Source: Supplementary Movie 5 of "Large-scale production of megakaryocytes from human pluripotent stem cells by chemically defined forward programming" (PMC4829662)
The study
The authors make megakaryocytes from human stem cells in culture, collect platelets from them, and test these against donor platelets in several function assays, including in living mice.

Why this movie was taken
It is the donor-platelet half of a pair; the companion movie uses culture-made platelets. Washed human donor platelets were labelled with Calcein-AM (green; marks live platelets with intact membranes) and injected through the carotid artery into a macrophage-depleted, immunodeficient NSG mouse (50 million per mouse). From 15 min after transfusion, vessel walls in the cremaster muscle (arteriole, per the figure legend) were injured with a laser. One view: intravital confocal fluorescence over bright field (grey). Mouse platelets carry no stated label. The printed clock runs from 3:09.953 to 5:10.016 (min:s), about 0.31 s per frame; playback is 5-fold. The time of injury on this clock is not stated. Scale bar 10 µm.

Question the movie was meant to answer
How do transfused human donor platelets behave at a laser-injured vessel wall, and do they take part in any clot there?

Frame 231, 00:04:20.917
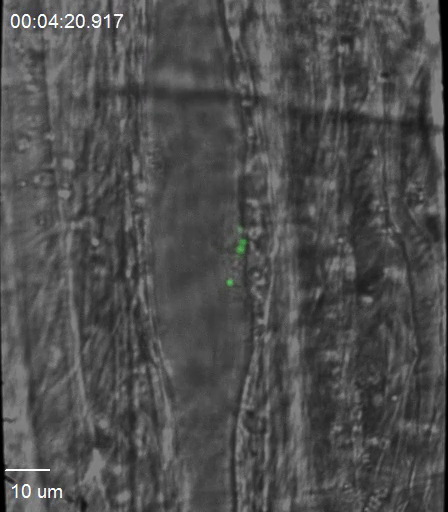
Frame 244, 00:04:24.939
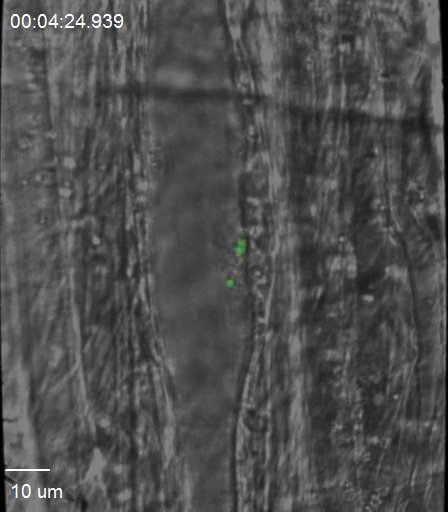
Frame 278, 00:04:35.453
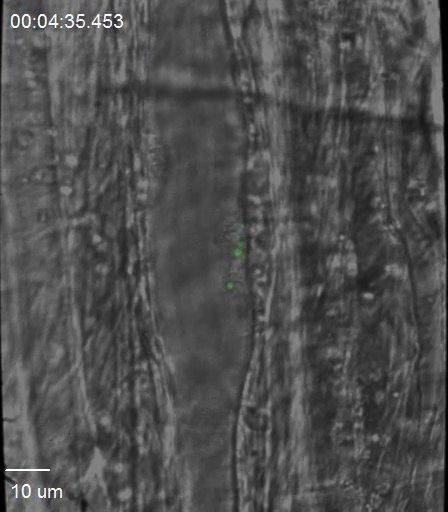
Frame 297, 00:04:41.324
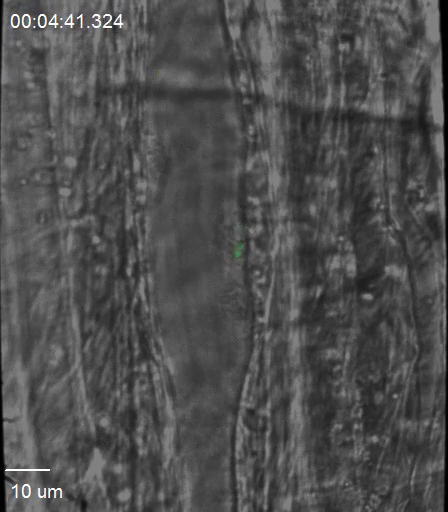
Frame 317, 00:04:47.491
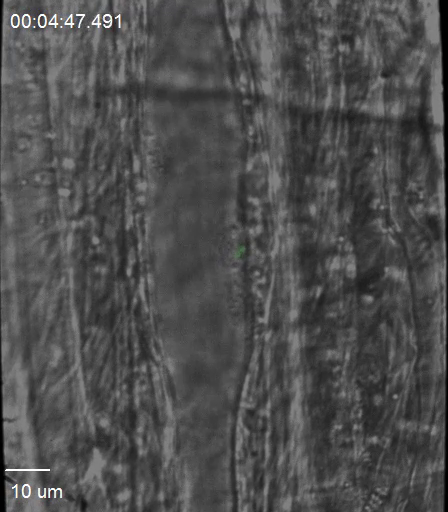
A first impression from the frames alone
Donor platelets skim the exposed shoulder but lodge in the lee, while unlabelled material builds upstream. Frames show: after 4:18 donor cells at the shoulder or lumen face are transient (frames 225, 245-249, 331, 367-370 and about 388). The one new lasting capture is at the downstream end (frame 331 onward). Unlabelled grain meanwhile extends upstream of the pair. Established knowledge: capture at high shear relies strongly on GPIb-von Willebrand factor, and that contact is impaired across human and mouse; integrin capture works better where flow is slow. Inference: species mismatch could partition human cells into the sheltered lee and mouse cells onto the exposed face, so a mouse model would under-report human recruitment at the shoulder. The early second platelet, held upstream of the first, shows the rule is not absolute.

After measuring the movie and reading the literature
Late donor platelets touch the clot and leave
Late in this one movie up to five human donor platelets brush the exposed face of a mouse clot and leave while one slides to its downstream end and stays, but four of five earlier held platelets sat on the upstream side, so the movie does not show that human cells are kept off the exposed face.

Transfused human platelets in this injured mouse arteriole do what platelets usually do at a thrombus: some stick, others touch the surface and leave. The tests that could assign a cause (labelled mouse platelets, measured shear, compatible VWF, GPIb blockade) cannot be run on this movie.

The reader's late events are largely real. After 4:18 labelled cells touch the lumen face near frames 225, 245-249 and 367-370 and go within a second or two. One moves about 1.2 µm per frame, slow enough to be tethered (inference). One late cell first shows on the lumen face at frame 329, slides about 4 µm and rests at the downstream end to the last frame. Unlabelled grain extends about 8 µm upstream.

The rule drawn from these events fails. Of five donor cells held before frame 215, four lie in the upstream half of the clot as the authors outlined it at 4:11; two last to the end. A lee contact fails at frame 223. Across the movie, 4 of 10 contacts on the upstream or lumen face held, and 2 of 4 downstream (p=1.0). Late cells alone give 0 of 5 against 1 of 2 (p=0.29), which leans the reader's way but rests on at most seven events, two of them weak. Retention may instead fall with time, 5 of 7 early to 1 of 7 late, also not significant (p=0.10).

The late capture coincides with an apparent loss of the clot's tail between frames 329 and 330, so the cell probably came to rest at a newly made end. A control box above the clot fell too, so part of that drop may be focus.

In the companion movie, 4 of 7 held culture-made human platelets start in the upstream half and 3 of 7 end there; one in the upstream third is held from frame 151 to 236, about 26 s. Two others slide downstream.

Compression residues reset at frames 201 and 301, the frame-331 spot is one bluish frame, and held cells dim steadily, so disappearance is not release.

The paper already describes rolling and 'thrombus surface surveying', without mapping position in the passages read. Sliding into slower flow and then arresting is described for platelets in general (PMC6763557). A species barrier between VWF and GPIb is known (PMC3736878), yet GPIb-alpha on human platelets tended to help them enter mouse thrombi (PMC5442763). Ordinary surface contact is the better account; species partition of late cells is not excluded, but has little support here.

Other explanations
1. Species mismatch partitions human cells to the lee (about 4%).
- For: late face 0 of 5 held; human VWF binds mouse GPIb poorly (PMC3736878), though that is the reverse pairing.
- Against: four of five early held cells sit upstream; whole movie 4 of 10 against 2 of 4, p=1.0; Movie 6 holds human cells upstream; slow rolling suggests a working tether of some kind (receptor untested); retaining GPIb-alpha on human platelets tended to raise their count in mouse thrombi (PMC5442763, p=.0556).

2. Shear-gradient trapping downstream in all platelets (about 12%).
- For: the slide at f329-333, and two slides in Movie 6, fit the reviewed two-step model.
- Against: one late event in the donor movie; the lee contact at f223 failed; shear not measured.

3. Focus, compression residue and dimming create or hide contacts (about 9% as main cause).
- For: residues reset at f201 and f301; f331 is one bluish frame; f388 is a faint streak.
- Against: the cells at f225, f247 and f368-369 are clear of residue.

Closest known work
PMC6763557 (review, opened), nearest: VWF-GPIb tethers let platelets move into slower flow downstream, where integrin alphaIIb-beta3 stabilises them (citing Nesbitt 2009, not opened). Same: slide then arrest downstream. Differs: not about species mismatch. What is left as new: only the human-in-mouse partition, which the counts here do not support.

PMC4829662 (source, opened): reports rolling and surface surveying; no position or dwell time in the passages read.

PMC3736878 (review, opened): human VWF interacts poorly with mouse GPIb-alpha. Differs: reverse pairing, no spatial pattern in the passages read.

PMC5442763 (opened): human iPSC platelets in mouse laser/ROS thrombi; GPIb-alpha retention tended to raise incorporation (p=.0556). Differs: no shoulder-lee map in the passages read.

PMC3788741 (opened): simulation with in vivo comparison; stagnation zones both upstream and downstream of an arteriolar thrombus, so the upstream edge is not simply high shear.

PMC4284388 (opened) and PMC6976668 (opened): nothing on spatial partition in the passages returned.

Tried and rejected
- Each frame's green spot as a separate contact: rejected, neighbouring frames may be one cell.
- Whole-aggregate threshold extents for f281-318 and f383-390: rejected, they spread to the window edges; boxes with controls used instead.
- Tail texture drop as focus alone: the control below did not fall with it, the control above did (4.2 to 2.5, f327-330), so part may be focus; the tail is also absent by eye at f330-334.
- Loss of the early lee cell near f294 as release: undecided, it dimmed steadily first.
- The first script of a check failed for memory; rerun as a check.
- Searches 22-25 and 27-31 found no shoulder-lee map for human platelets in mice; only open PMC titles and abstracts are searchable.
- Not run: labelled mouse platelets, calculated shear, human-compatible VWF mice, GPIb blockade (no such data here).

